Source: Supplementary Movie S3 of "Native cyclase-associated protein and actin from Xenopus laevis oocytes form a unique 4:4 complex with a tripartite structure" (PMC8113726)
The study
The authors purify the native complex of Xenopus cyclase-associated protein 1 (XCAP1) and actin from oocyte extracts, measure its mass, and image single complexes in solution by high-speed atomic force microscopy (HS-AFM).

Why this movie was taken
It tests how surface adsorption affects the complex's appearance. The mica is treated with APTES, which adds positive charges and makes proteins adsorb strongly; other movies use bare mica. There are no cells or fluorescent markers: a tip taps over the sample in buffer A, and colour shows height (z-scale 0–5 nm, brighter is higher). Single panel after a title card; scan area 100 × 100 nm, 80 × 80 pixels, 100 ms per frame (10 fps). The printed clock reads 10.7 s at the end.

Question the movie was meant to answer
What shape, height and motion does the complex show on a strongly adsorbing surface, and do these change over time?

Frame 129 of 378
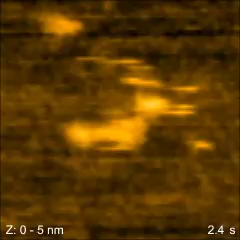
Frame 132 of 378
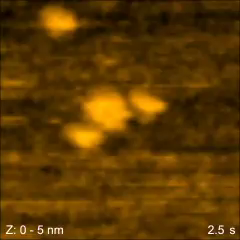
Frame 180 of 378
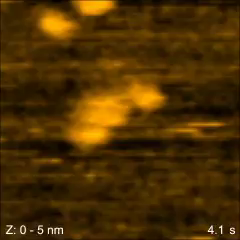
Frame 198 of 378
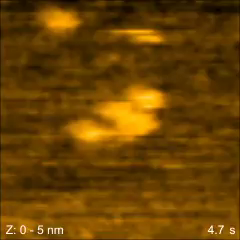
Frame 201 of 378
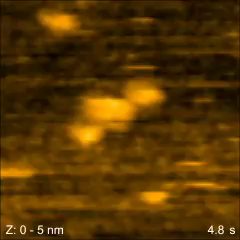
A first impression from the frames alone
The middle body repeatedly resolves into two sub-bodies with a groove between them. Seen: the middle body looks like two adjacent elongated pieces at about 1.3 s (frame 97), 2.8 s (141), 4.2 s (184) and 4.7 s (198), with a weaker division near 7.8 s (291). It is one compact body at 0.9, 2.5 and 6.0 s. The earlier notes called this spreading and did not treat it as recurring substructure. Inference: a tetrameric core could open reversibly into two halves, for example two pairs of helical folded domains hinged at the coiled coil. Such opening would bear on how the N-terminal half engages a filament end. The groove often runs near the scan direction, so a core that moves part-way through a scan, or line noise, could produce the same look.

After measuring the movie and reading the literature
Split look of the core is probably imaging noise
In 12 of 93 usable snapshots the middle of a single CAP–actin complex seems cut in two, but the cuts are shallow, come about as often as picture noise would make them and do not last, so they give no support for a core that opens on a hinge, though a brief or very shallow opening cannot be ruled out.

The question is whether the middle globule of one CAP–actin complex on APTES mica opens reversibly into two halves. The decisive tests (backward trace, rotated fast axis, raw heights) cannot be run on this movie, and only one molecule was counted here.

The look is real in 4 of 5 named frames. At 97, 141, 184 and 291 the core has two peaks with a dip of 0.17–0.26 nm; at 198 only the outline is sheared. The three frames called compact have one peak.

Across the movie, 12 of 93 clean scans have a dip above 0.1 nm. Adding real background noise to the averaged core predicts 14.4. Above 0.2 nm there are 7 against 2.5 expected (P = 0.013), which speaks against noise alone; without three scans with streaks or arm overlap it is 4 of 90 (P = 0.23), but that exclusion was made afterwards. The null is sensitive to noise scale, although noise on core and background match.

Splits do not persist: one consecutive pair, 1.2 expected. All 12 lobe pairs lie at 45–124° to the fast scan axis, more than noise patches predict (P = 0.002), which fits line-related causes but also a groove along this non-rotating molecule. In the bare-mica movie S2 dips are rarer (5 of 90 above 0.12 nm, none above 0.2 nm), and their orientation settles nothing.

Motion is a second sufficient cause. The core shifts by about 3 nm between scans. Joining the top of one unsplit scan to the bottom of the next creates splits in 18% of 287 composites, rising to 30% when the core has moved more than 3 nm. Frame 97 shows the expected edge step and extra area and volume; frame 184 shows neither and looks like a noisy line. Over the movie, split cores are not significantly larger, so motion is not the general cause, and which cause acts where is inferred.

What remains open is limited by sensitivity. Grooves of 0.3 nm are found in only 27% of scans. The mean core disfavours a permanent groove of 0.5 nm or more, but is blind to shallower or occasional ones.

The source paper treats the middle domain as one globule; all six figures and the supplement show no split core. Its HFD-tetramer model makes halves imaginable. Distortion of molecules that move during a scan is described in an HS-AFM review. I judge the look most likely an imaging artefact (about 80%); the hinge is untested rather than disproved.

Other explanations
(a) Brief reversible opening into two halves: about 10%. For: the paper's four-HFD model (Fig. 6); the excess above 0.2 nm; unchanged mean area and volume, as mass-conserving opening would give. Against: the 4 dips in 5 named frames are only 0.17–0.26 nm, no persistence, frequencies near noise. The mean core cannot test this: grooves put into 13% of scans leave no dip even at 1.2 nm.
(b) Permanent shallow two-lobed core: about 7%. Injected into every scan, a 0.5 nm groove leaves a 0.07–0.13 nm dip in the mean core and 0.8 nm leaves 0.21–0.31; the real mean core has 0.00. So ≥0.5 nm is disfavoured; ≤0.3 nm is not excluded (0.00–0.06).
(c) Arm overlap or a passing particle: about 3% as the general cause. Seen in scans 39, 43 and 49, which were excluded; possible in 69, 96 and 106.
Natural rotation test (S3 arm axis about 31°, late S2 119–129°): inconclusive. In late S2, of five non-merged pairs above 0.1 nm, four lie at 90–129° and one at 22° from the fast axis; two of the four (124°, 129°) lie as close as 4–5° to the molecular axis. It neither proves scan-locking nor shows the same groove direction in the molecule.

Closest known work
PMC8113726 (source, opened): same movie; MGD as one globule, HFD tetramer hypothesised; no sub-bodies or opening reported.
PMC10077026 (opened, passages read): HS-AFM review describing data asynchronicity, the distortion produced when a molecule moves during the raster. Nearest known explanation; it concerns another complex, and no new effect is left here beyond one more possible instance.
PMC12363965 (opened, passages read): XCAP1 on actin filaments by HS-AFM, tetrameric; no split core in the passages read.
PMC6888645 (opened, passages read): N-terminal fragments of human CAP1/2 are tetramers by sedimentation and native MS; halves or hinge not addressed in the passages read.
PMC13703239 (opened, passages read): review; CAP oligomer state unsettled.
PMC6876575: search listing only, not opened.

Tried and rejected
First arm tracker failed and its numbers were discarded. One script stopped on a syntax error and was rerun.
Withdrawn from my earlier draft: that the single-peaked mean core argues against intermittent opening (injection shows it is blind to that); that S2 favours a scan-locked feature (now inconclusive); and that motion over up to 300 ms is needed for the splice (the one-scan splice alone gives 18%).
Area or volume as a sign of splitting: no difference (area 269 vs 255 nm², volume 522 vs 515 nm³).
Arms as negative controls: dropped, about half the core's area. The noise null depends on scale: above 0.1 nm it gives 3.8% at 0.7×, 15.5% at 1.0× and 38% at 1.3×; 1.0× was used because core and background noise match. At 0.7× the observed 13% would be an excess.

